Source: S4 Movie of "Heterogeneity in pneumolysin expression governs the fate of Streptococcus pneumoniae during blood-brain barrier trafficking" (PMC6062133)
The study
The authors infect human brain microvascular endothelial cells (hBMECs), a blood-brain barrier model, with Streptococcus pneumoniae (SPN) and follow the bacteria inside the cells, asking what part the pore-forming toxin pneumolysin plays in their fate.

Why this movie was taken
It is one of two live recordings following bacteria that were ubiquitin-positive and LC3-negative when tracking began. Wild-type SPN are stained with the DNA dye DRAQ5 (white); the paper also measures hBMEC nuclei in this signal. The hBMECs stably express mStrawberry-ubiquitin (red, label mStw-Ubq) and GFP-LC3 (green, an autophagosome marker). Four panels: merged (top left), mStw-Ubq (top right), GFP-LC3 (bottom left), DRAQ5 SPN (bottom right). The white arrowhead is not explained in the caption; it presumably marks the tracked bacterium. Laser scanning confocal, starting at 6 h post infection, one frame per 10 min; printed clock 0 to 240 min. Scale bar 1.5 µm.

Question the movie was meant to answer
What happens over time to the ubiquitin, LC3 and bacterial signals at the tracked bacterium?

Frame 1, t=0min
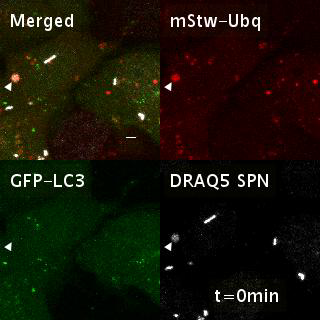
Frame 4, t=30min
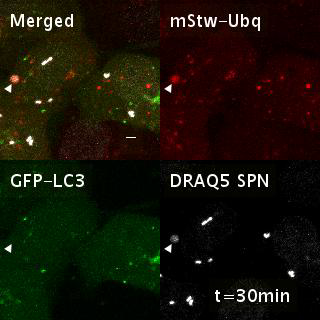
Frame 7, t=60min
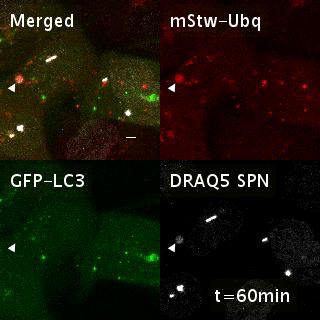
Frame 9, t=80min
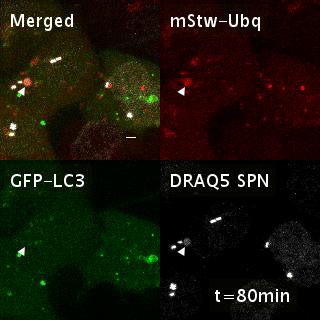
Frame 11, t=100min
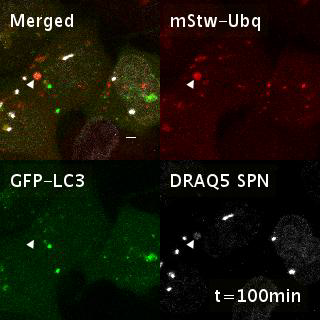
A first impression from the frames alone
Bacterial DNA signal fades inside a ubiquitin-coated body that gains no LC3 shell and does not visibly shrink. DRAQ5 in the body falls slowly over about 2 h to roughly a third of its start, then to a trace by 230-240 min. mStrawberry-ubiquitin stays strong at about the same width, and no GFP-LC3 ring is seen at any 10-min sample. Disposal of the tagged object might be expected to remove tag and cargo together, but here the DNA signal goes and the tagged material stays. Inference: the tag sits on vacuole membrane, wall or protein residue that outlasts the genome, so counting ubiquitin-positive objects could include dead remnants. Leakage, nuclease digestion and dye loss are not separated.

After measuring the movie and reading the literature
Bacterial DNA stain fades, ubiquitin tag stays
In one tracked body the DNA-dye signal almost vanishes over four hours while its ubiquitin tag keeps its brightness and size; the authors already plot this, and why the dye disappears cannot be settled from the movie, because four of five other bacteria followed late in the movie fade too.

What cannot be tested comes first. No movie here carries a wall or protein label together with ubiquitin, a viability reporter, z-stacks, or a dye-loss control. Why the DNA dye fades, and what the remaining ubiquitin sits on, are therefore open.

What is seen: one tracked, ubiquitin-tagged body loses DNA dye from 76-80 to 6-12 grey levels over four hours, passing 34-26 at about two hours, while its ubiquitin stays at 117-143 and its width at 7-8 pixels. No LC3 shell appears in 25 of 25 samples; the same kind of measure detects recruitment in S3 Movie's body, about 2.5 times background. A weak, diffuse LC3 excess does build up in the core late. In S3 Movie the one tracked body also loses dye and keeps ubiquitin, although it gains LC3. The split is thus 2 of 2 bodies in the two movies that can show it, and is not peculiar to the LC3-negative route.

It is already published. Fig 5C is this movie, Fig 5D plots these three curves, and the text says such bacteria degrade while remaining associated with ubiquitin. What the passages I read leave out is that the tag may mark a remnant and inflate counts.

Does the dye report the genome? Four of five other bacteria with enough late frames fade, including the one with almost no ubiquitin enrichment, which ends at 0.23 of its start. Host nuclei gain dye two- to three-fold. Both suggest general dye loss. Several measurements count against leaning on this. One of five bacteria does not fade. The low-ubiquitin bacterium lies in a cell whose red puncta also dim by half, and it shrinks from 24 to 7 pixels, so focus or bleaching may explain its loss; red and green dim by about a quarter across the panel late on. Nuclear gain stops or reverses while bacteria fade fastest. And protein-labelled bacteria in the S1 and S2 examples fade too, which DNA-dye escape cannot explain, though bleaching could.

On balance I favour breakdown inside or beneath lasting ubiquitinated material (about 0.5), with dye loss or bleaching as the main cause at about 0.4. The body is also rounder and dimmer than the narrow, saturated bacteria around it, so it may have been damaged before tracking began, or may not be a single coccus.

The remnant idea is allowed but not shown (about 0.3). It needs a second bacterial label and killed, untagged bacteria imaged the same way. The finding is real, ordinary for this paper, and scored low.

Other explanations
(1) Non-specific dye loss (escape to host nuclei, or bleaching) as the main cause, about 0.4. For: the low-ubiquitin bacterium C falls to 0.23, 4 of 5 fade late, nuclei gain dye. Against, and the reason I lowered this from my first draft: 1 of 5 does not fade; nuclear gain stops or reverses after about 100-190 min while bacteria fade fastest afterwards, so dye transfer does not explain the late phase; C and B lie in the right-hand cell, where the brightest red puncta also drop from 195 to 101 and C shrinks from 24 to 7 px, so focus or bleaching there may account for their loss; C starts saturated, hiding early loss.
(2) Focus drift of the tracked body, about 0.05. Against: its ubiquitin keeps intensity and width. Whole-panel red and green medians do dim late, 34 to 26 and 33 to 24, so the last frames are dimmer overall.
(3) Display clipping: exaggerates the end only; not the cause.
(4) The body was already swollen or dead at the start, or is a bacterium in a large coated vacuole, or host debris: it is round and dim while other bacteria are narrow and saturated. Untested, about 0.3; compatible with the other readings.

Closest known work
Nearest: PMC6062133 (source; opened in passages and figures): same body, same three curves. Left as new: only the untested remark that counts may include remnants. PMC10032600 (opened in passages), same group: ubiquitinated pneumococci associate with proteasome subunit beta7; MG132 improves persistence of wild type but not of a mutant lacking PspA and BgaA; no tag-outlasts-DNA claim in those passages. PMC12758243 (passages): in zebrafish, ubiquitin staining in only about 5% of phagocytes with Lc3-decorated bacteria; different system. PMC5073074 (passages): intracellular dye fading caused by growth, not death; different dye and organism. PMC8765393 not available. PMC7669544, PMC5500369, PMC5832981: search hits only, not opened.

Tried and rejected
Body shrinkage and focus drift. Transient LC3 ring: none, 10-min sampling only. A check prints NaN percentiles where random spots fell wholly on masked pixels; ranks count those as not lower. My earlier wording that untagged bacteria (plural) fade was too broad: only C is low in ubiquitin. The similar half-times of C and the tracked body in a check are not kept as evidence: a check's segmentation gives 56 rather than 64-67 min, and saturation and dimming in that cell affect C. Bacterium A was followed from a check but its track breaks in a check at frame 10; it is counted late only as a separate track. First S3 tracker drifted and was replaced. Searches for VCP killing and ubiquitin-positive ghosts found nothing closer.

